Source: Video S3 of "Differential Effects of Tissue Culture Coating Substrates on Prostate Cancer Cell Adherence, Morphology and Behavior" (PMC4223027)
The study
The authors grow LNCaP cells, a human prostate cancer line derived from a lymph node metastasis and known for weak attachment to culture surfaces, on uncoated wells or on wells pre-coated with poly-L-lysine, poly-L-ornithine, fibronectin, laminin or collagen type IV. They compare adhesion, proliferation, shape, movement and gene expression.

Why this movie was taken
It is one of six time-lapse movies, one per surface; this one shows cells on poly-L-ornithine, a synthetic poly-amino acid. Cells were seeded at 1.58×10^4 cells/cm2 in a coated 6-well plate and filmed in a single field with a Zeiss Axio Observer light microscope, 20× objective. There is no fluorescent marker; the grey-scale image is transmitted light. The printed clock (h:min:s) runs from 0 to about 96 h. The methods state one image every 15 min, but 193 frames over 96 h implies about 30 min per frame. Scale bar 50 µm.

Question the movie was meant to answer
How do the shape, attachment and movement of LNCaP cells on this coating change, if at all, over four days?

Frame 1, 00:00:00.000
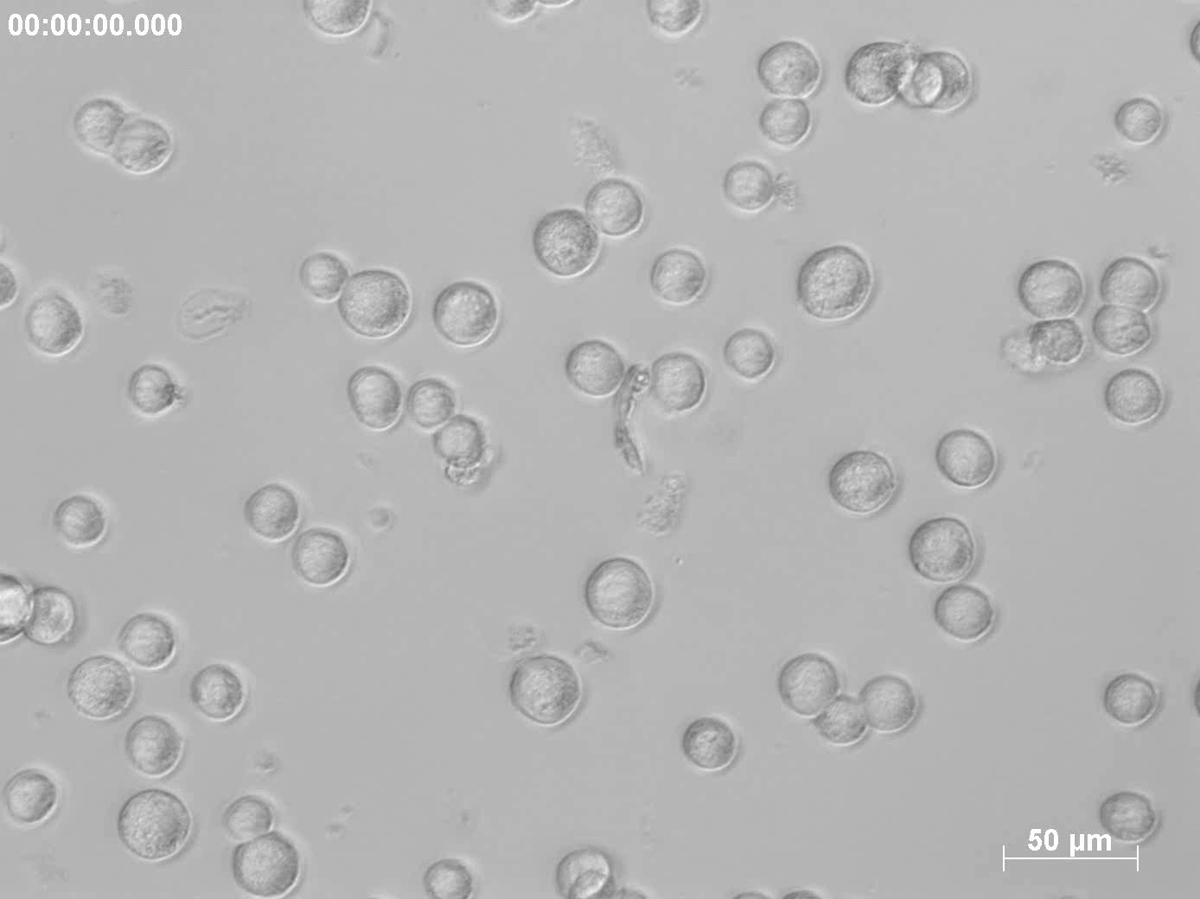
LNCaP cells are prostate cancer cells that usually grip culture surfaces poorly, and here they have just met a substrate that offers charge but no adhesion sequence of its own. Poly-L-ornithine is positively charged, so it can hold the negatively charged sugars and proteoglycans of the cell surface without engaging integrins. To spread, a cell normally needs integrins bound to ligand and linked to actin, so that actin polymerisation can push the edge outward against cortical tension. On this coating those ligands would probably have to come from adsorbed serum proteins or matrix the cells secrete. The movie therefore asks whether electrostatic capture can lead to true spreading, migration and growth.

At time zero the cells are still in the shape they had in suspension: nearly every one is a smooth sphere, roughly 18 to 27 µm across, with no lamella, protrusion or long axis. The actin cortex is presumably setting this shape, with little adhesion opposing it. Most cells are single, while some touch in pairs or threes, either from incomplete dissociation or from landing together; LNCaP cells are known to express E-cadherin, but contact here does not prove junctions. A few ragged remnants suggest some cells were damaged during handling. A single still frame cannot show how firmly any cell is attached.

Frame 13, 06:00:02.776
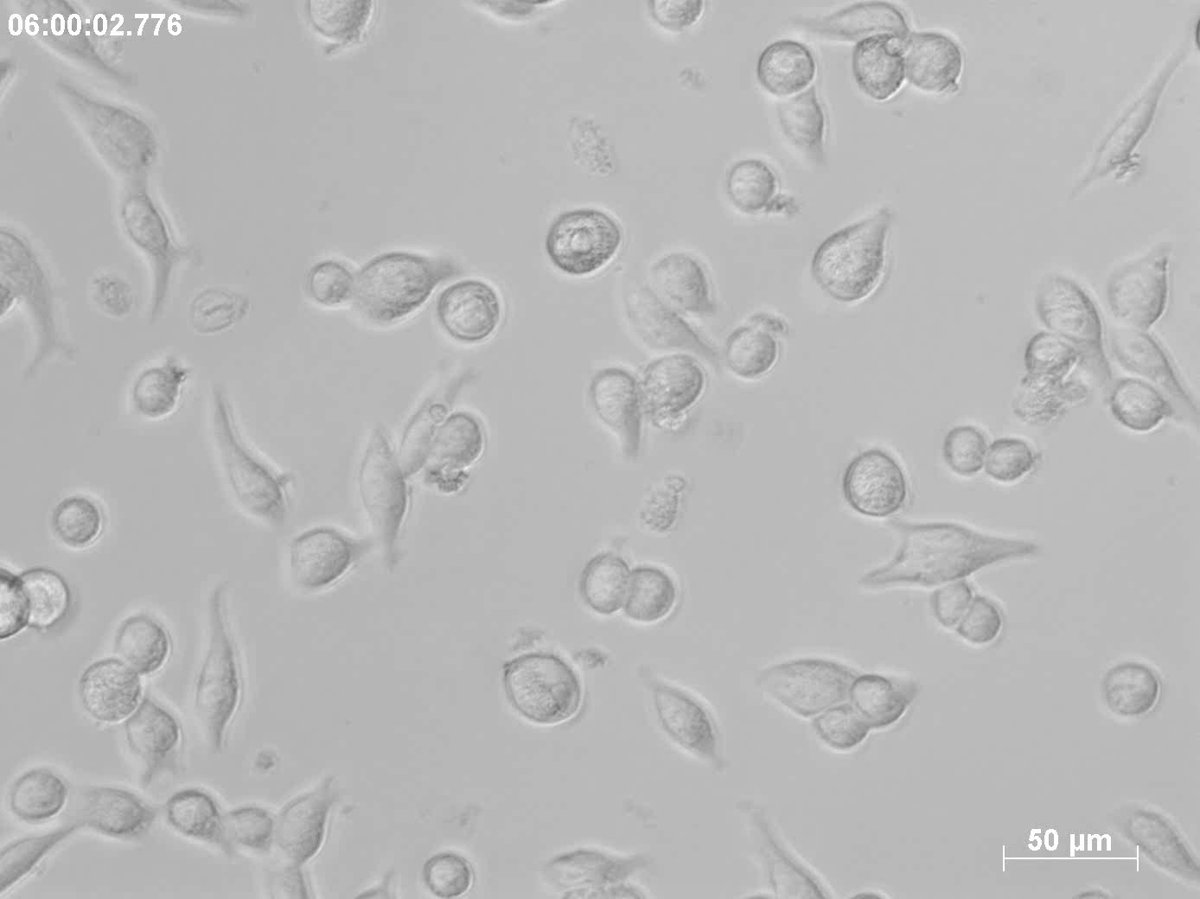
The LNCaP cells are moving from passive capture to active spreading. After about two hours with few shape changes, more cells push out one tapered protrusion, often followed by an opposing one, so that by six hours roughly half are teardrops or spindles with flatter bodies. One cell grows a point on one side by three hours, then extends the other way and ends with several anchored-looking corners. Actin-driven extension is probably now outpulling cortical tension through new adhesions. The lag could reflect serum or secreted ligand building up, or surface receptors recovering after detachment; these images cannot separate the two.

Spreading is unsynchronised: many cells stay round but hold their positions, as expected if capture precedes spreading. Several round cells, including large ones, are replaced by pairs of smaller cells, best read as divisions. These cells had probably entered the cycle before seeding, so mitosis here did not require prior spreading on this surface.

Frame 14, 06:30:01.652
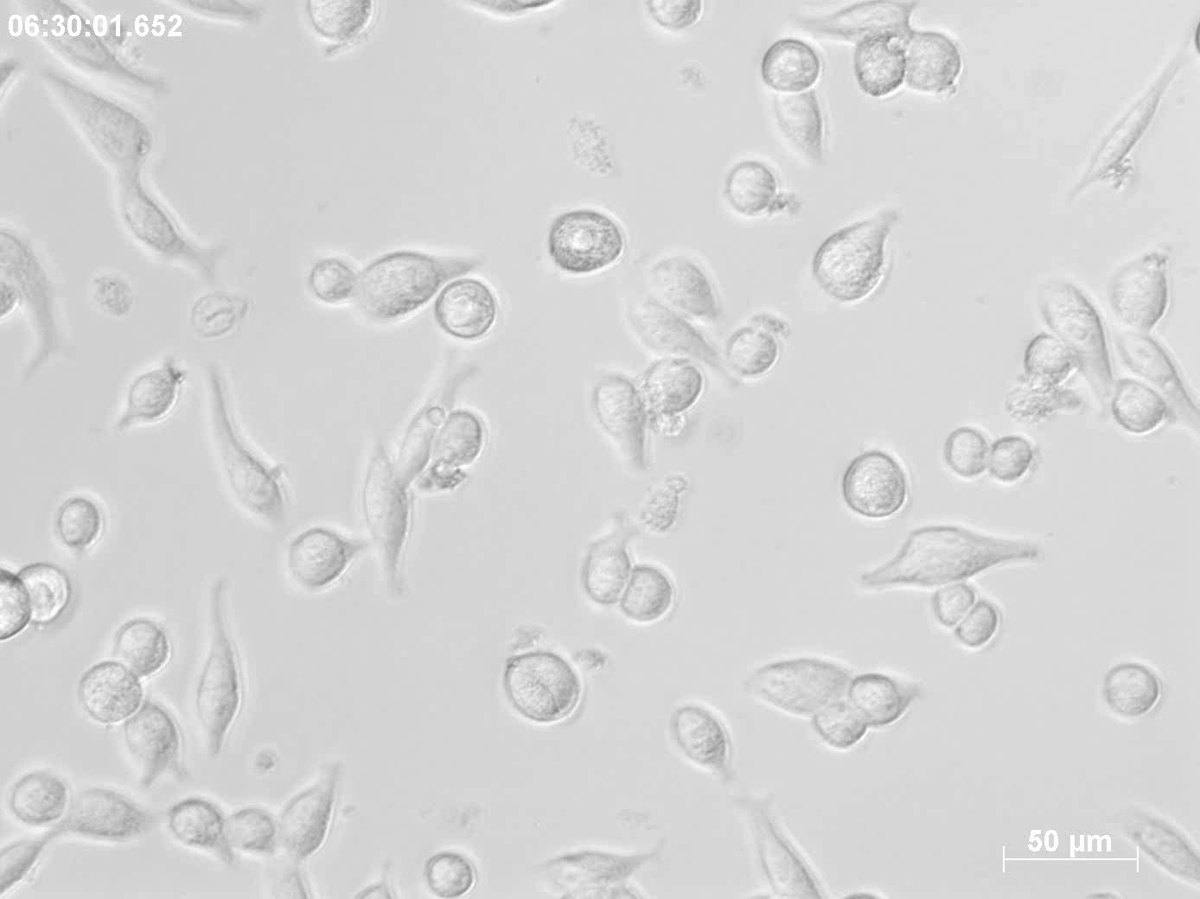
The LNCaP cells are now retracting edges as well as extending them, so their new adhesions appear reversible rather than a permanent electrostatic glue. The spindle near the lower middle loses its long upper process within this half hour, and its body shortens and shifts slightly toward the remaining opposite tip. This probably reflects release of weak adhesions and actomyosin contraction, and could be a first step of migration, though one small shift does not establish directed movement. The cell with several corners also pulls one in and becomes a smoother spindle, so that anchor was temporary.

Recruitment into spreading continues. One member of a central pair of round cells pushes a tapered process away from its partner, which stays round, and a small round cell elsewhere extends a point opposite its attached debris. Outward growth from the pair may reflect contact inhibition or simply free substrate on that side. Many other spheres barely change, so readiness to spread still differs from cell to cell.

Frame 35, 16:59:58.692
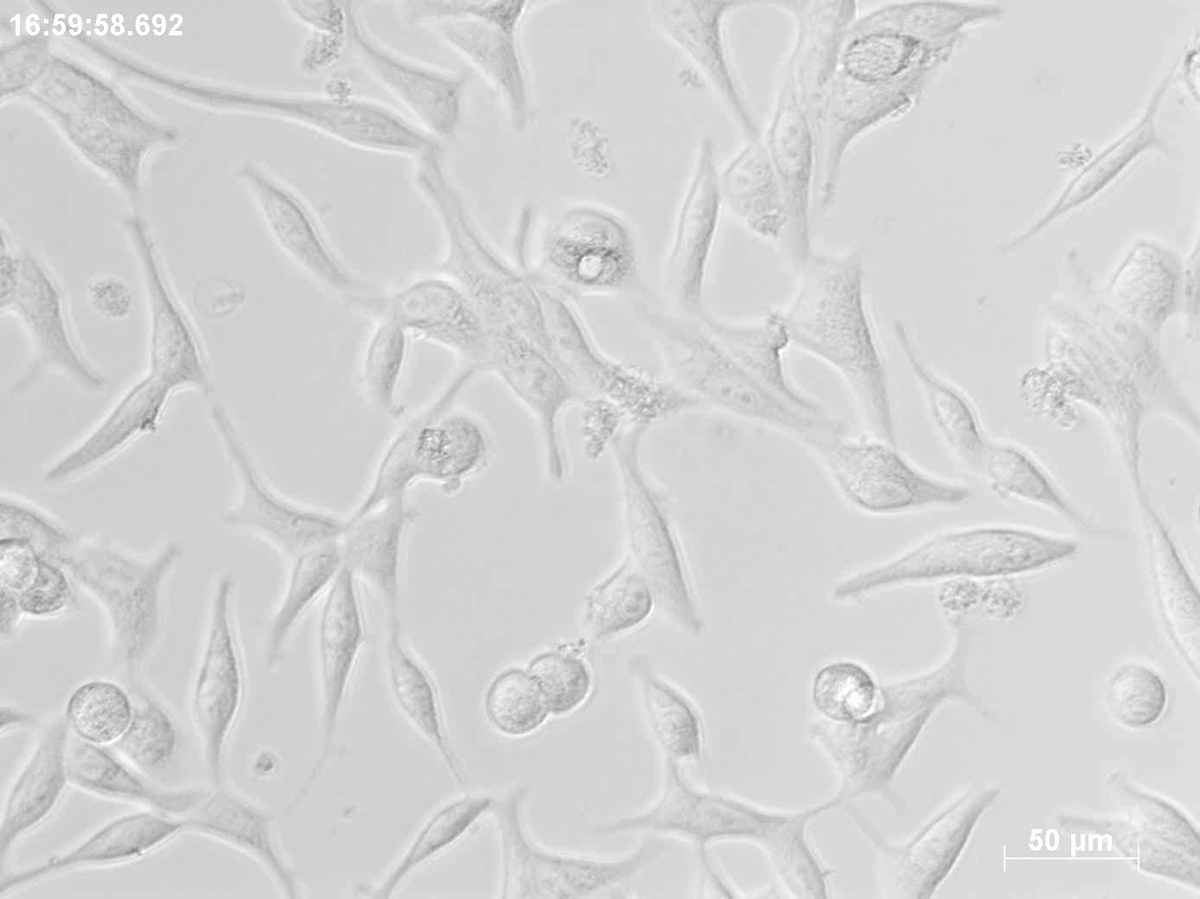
The LNCaP population has largely completed spreading, and the cells now behave as adherent, contractile cells. Most spheres have become flat spindles or cells with several processes, many touching neighbours end to end in a loose network. Integrin adhesions to adsorbed or secreted matrix probably support this, though transmitted light cannot show them.

Division now interrupts spreading only briefly in cells that had already spread. In the cluster left of centre, a tapered cell rounds by 9:00 and gives two daughters by 10:00; the spindle beside it rounds by 11:30 and divides by 12:00, and all four daughters are tapered by 13:00. In other cultured cells, adhesions and retraction fibres that persist through mitosis guide daughters back over their mother's footprint (PMC7614879), which may explain the speed. The large sphere below centre makes the contrast: it divides between 14:30 and 15:00 without ever having spread, and its daughters remain round.

Remaining round did not always mean waiting to spread: the small pair beside the broad spindle shrivels into granular clumps, probably dead, while another pair elongates after 13:30. One isolated sphere still holds its place unspread, so capture alone is not sufficient.

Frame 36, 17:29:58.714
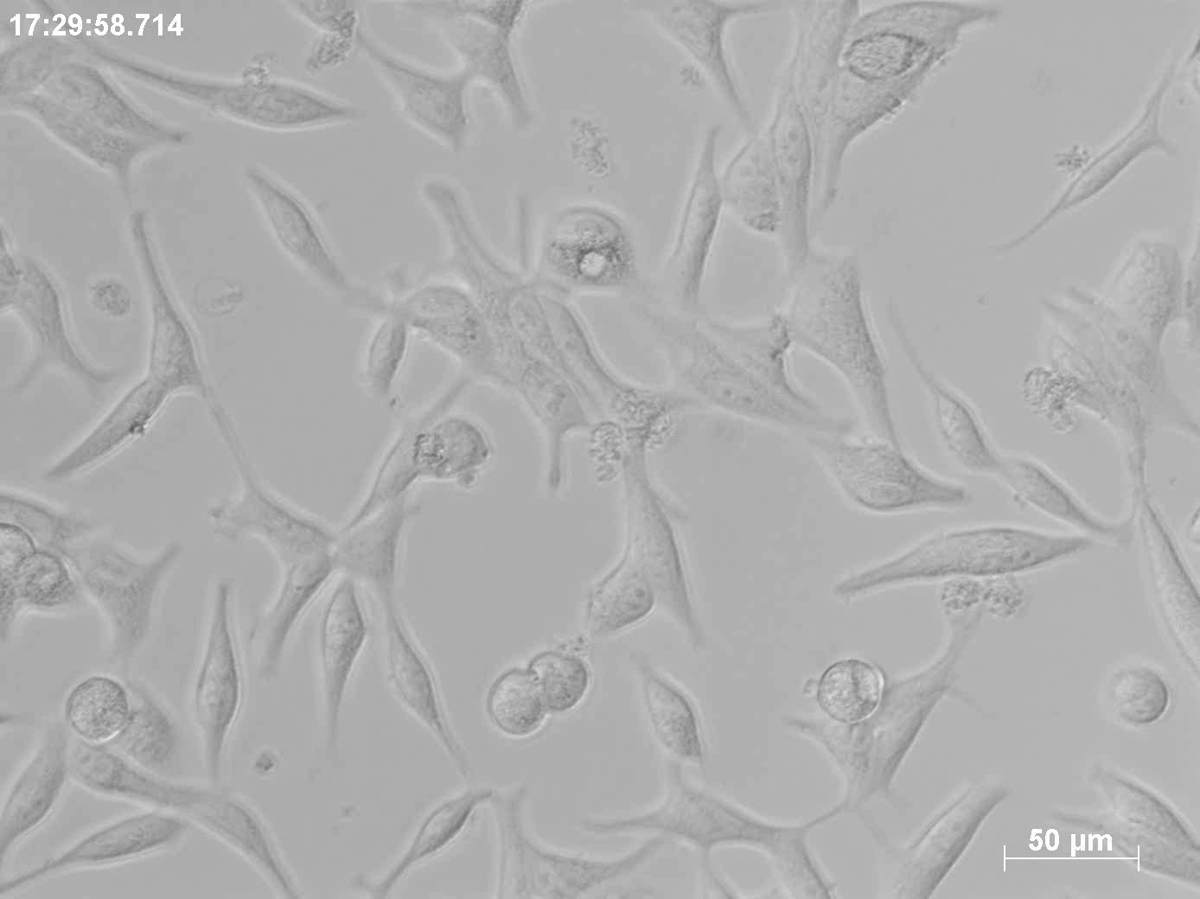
The LNCaP network is being remodelled by contraction, and its end-to-end contacts are proving reversible. The long spindle at upper left separates from the process of the central cluster: its tip withdraws by roughly 30 µm and its body shifts toward the far end, while the cluster's process shortens by about 10 µm to a blunt stub. Actomyosin tension probably pulled a weak junction or tip adhesion apart. Contact inhibition of locomotion could also make both cells withdraw, but one separation cannot distinguish these. The unequal recoil suggests that the cluster is anchored more firmly, perhaps by its several cells.

Below the left-hand junction of cells, a spindle also loses its long thin tail and becomes shorter and plumper, so release is not confined to cell contacts. Extension continues elsewhere: the broad spindle right of centre lengthens slightly at its tip. The isolated sphere and the central round pair stay unspread, so adhesion remains uneven across the population.

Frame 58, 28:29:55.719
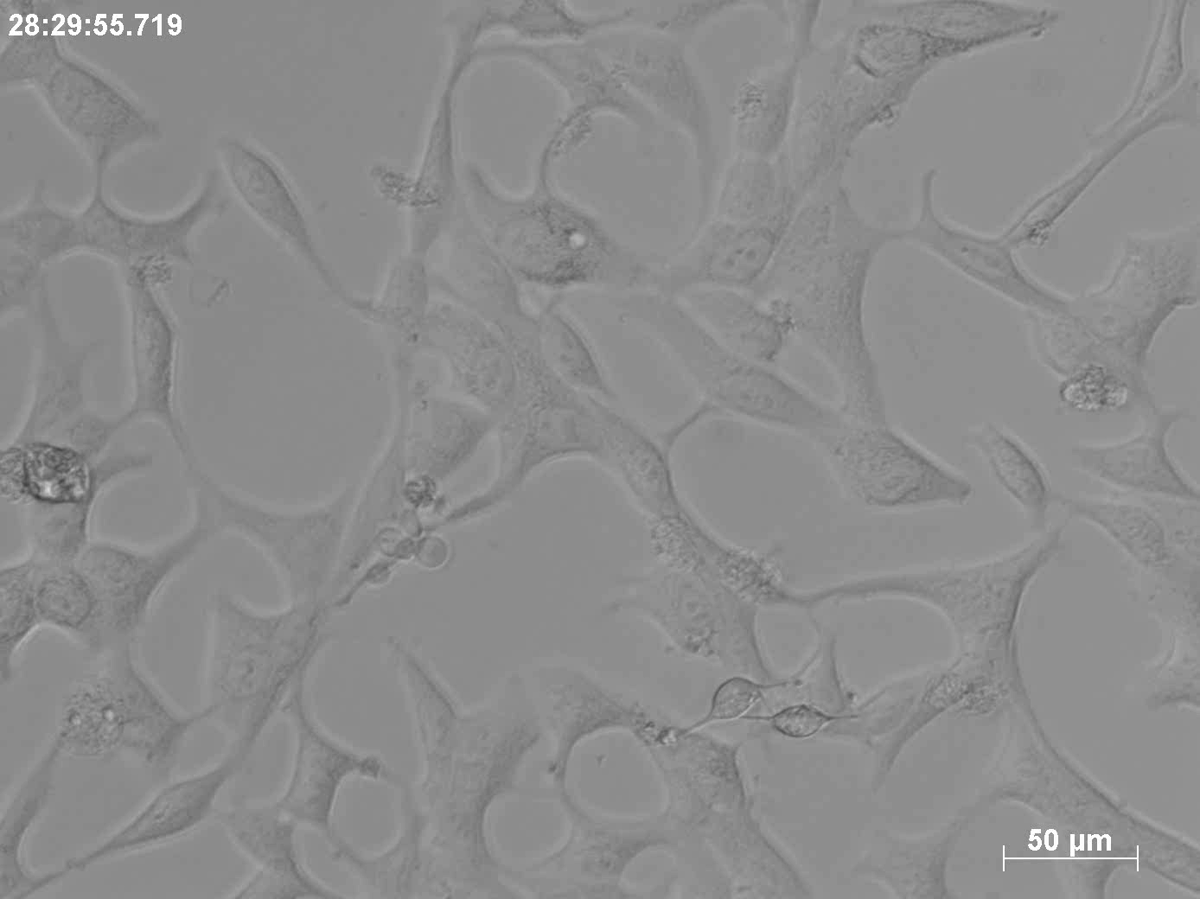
The LNCaP cells are joining into a flat, tension-bearing network, and the slowest ones have mostly caught up. The central round pair, which I cited as evidence of uneven adhesion, elongates from about 20:30, when a neighbouring process reaches it, is flat by 22:30 and is part of a strand by 24:00. The isolated sphere flattens over the same hours, and the vacuolated round cell becomes a tapered, spread cell. For these cells, spreading was delayed rather than blocked, perhaps until conditioned matrix or a neighbour supplied what charge alone did not.

At the left-hand junction, cells pull together and broaden into webs with smooth concave edges, the shape expected when cortical contraction acts between fixed adhesions. Reversible contacts can therefore still build a larger network.

Spread cells keep dividing: one is a sphere at 25:00, two bodies at 25:30 and flat by 26:30; a second, at right, appears to divide by 26:00, and one in the upper centre is two cells by 28:00. Death continues too. The lower-left sphere collapses into ragged clumps by 19:30, and a long thin cell lying along the left strand, its process still extended at 27:30, has probably become the string of blebs there at 28:30, consistent with apoptosis.

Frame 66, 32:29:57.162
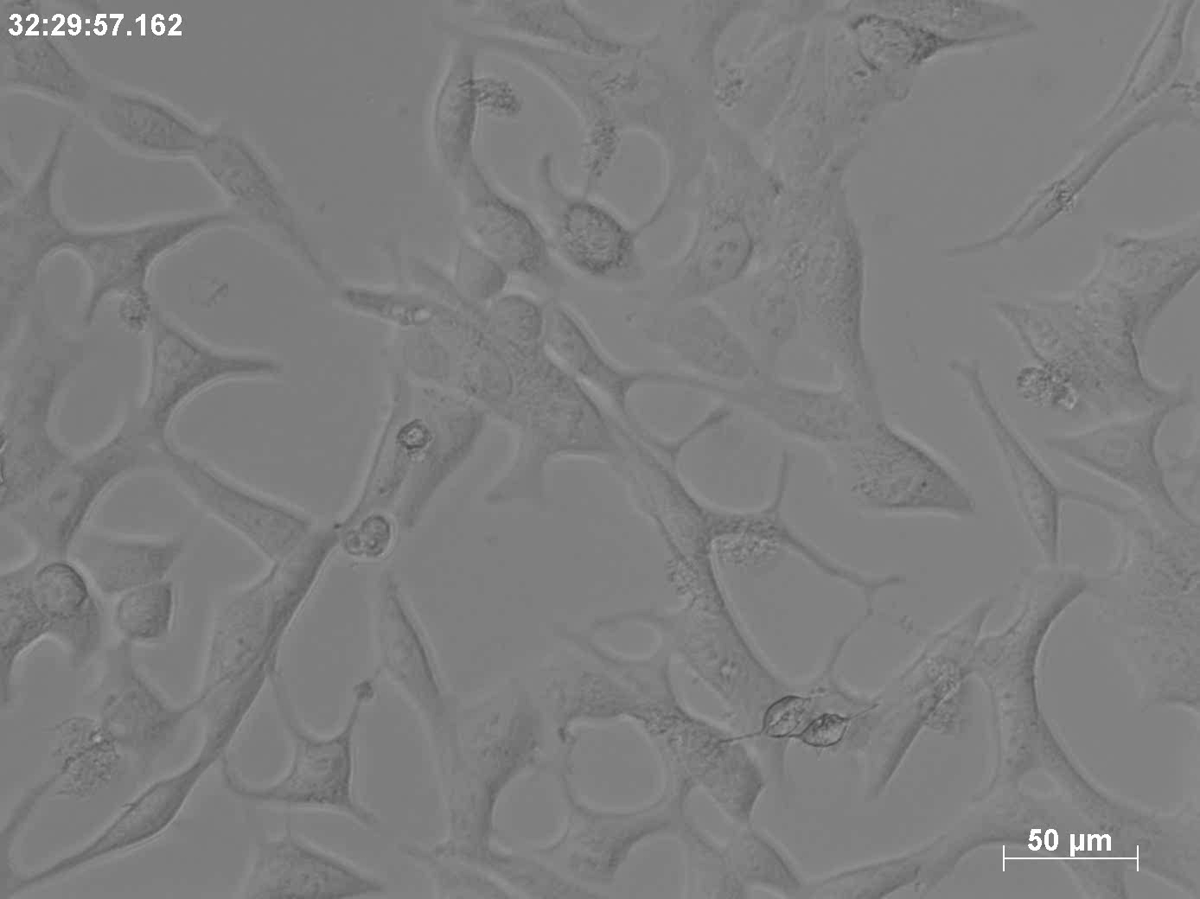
The LNCaP cells are proliferating as spread, adherent cells, and mitosis only briefly opens their network. Near the left cluster, a broad cell is a sphere by 31:30 and is replaced between 32:00 and 32:30 by two daughters that already have corners. At upper left, a spindle shortens and divides by 31:00, and its daughters are elongated again by 31:30. In the centre, the slow spreader with vacuoles pulls up into a sphere about 35 µm across at 31:00 and gives two round bodies by 31:30; three lie there at 32:00, so the division may have been tripolar, or a neighbour rounded too. Its vacuoles did not mark a dying cell. Known mitotic rounding combines adhesion loss with cortical tension; quick respreading suggests that anchors and usable matrix remain.

Contacts keep turning over. The bridge toward the lower-right junction thins into a branched process with a free tip, and a right-hand spindle loses its link to the central column and draws into its neighbours. The left web narrows into a straighter strand, probably under contraction. The vesicles beside it compact into a persistent clump, consistent with apoptosis.

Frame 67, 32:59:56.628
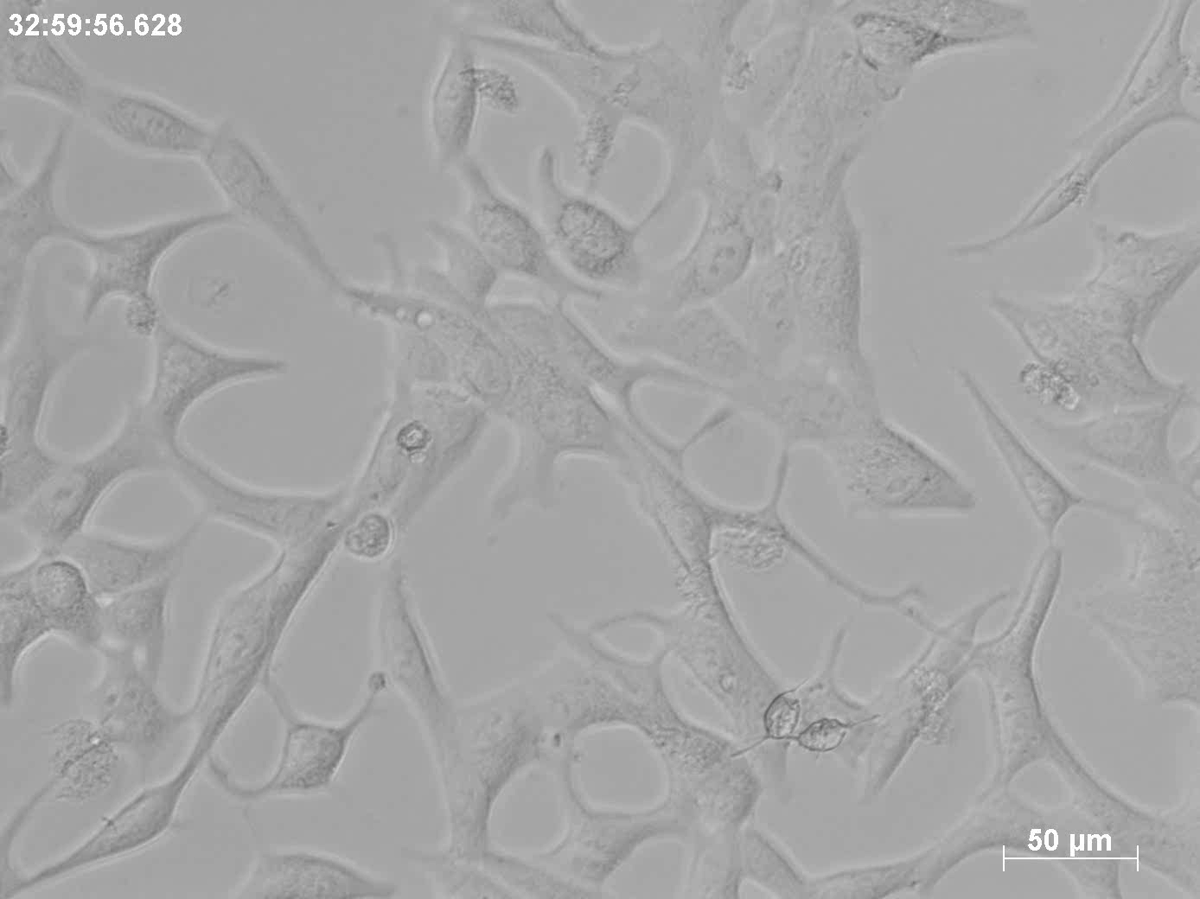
The LNCaP daughters are restoring their adherent shape while the wider network keeps exchanging anchors. In the left cluster, the compact lower daughter flattens and lengthens toward the cell below, and its sister draws out a tapered end. In the centre, the clearer bodies left by the large sphere's division flatten into the neighbouring mass, while the granular one stays compact with a process out. Retained adhesions and conditioned matrix probably make this faster than the first spreading.

Retraction is equally quick. The small cell beside the left strand withdraws its lower right process by roughly 15–20 µm and becomes more compact while keeping three others, consistent with local adhesion release under actomyosin tension. At the lower-right junction, a broad web narrows to a straight process. Nearby, the branched process loses its downward link but extends about 10 µm and appears to touch the junction, so the network swaps one contact for another. The dying clump beside the strand keeps compacting.

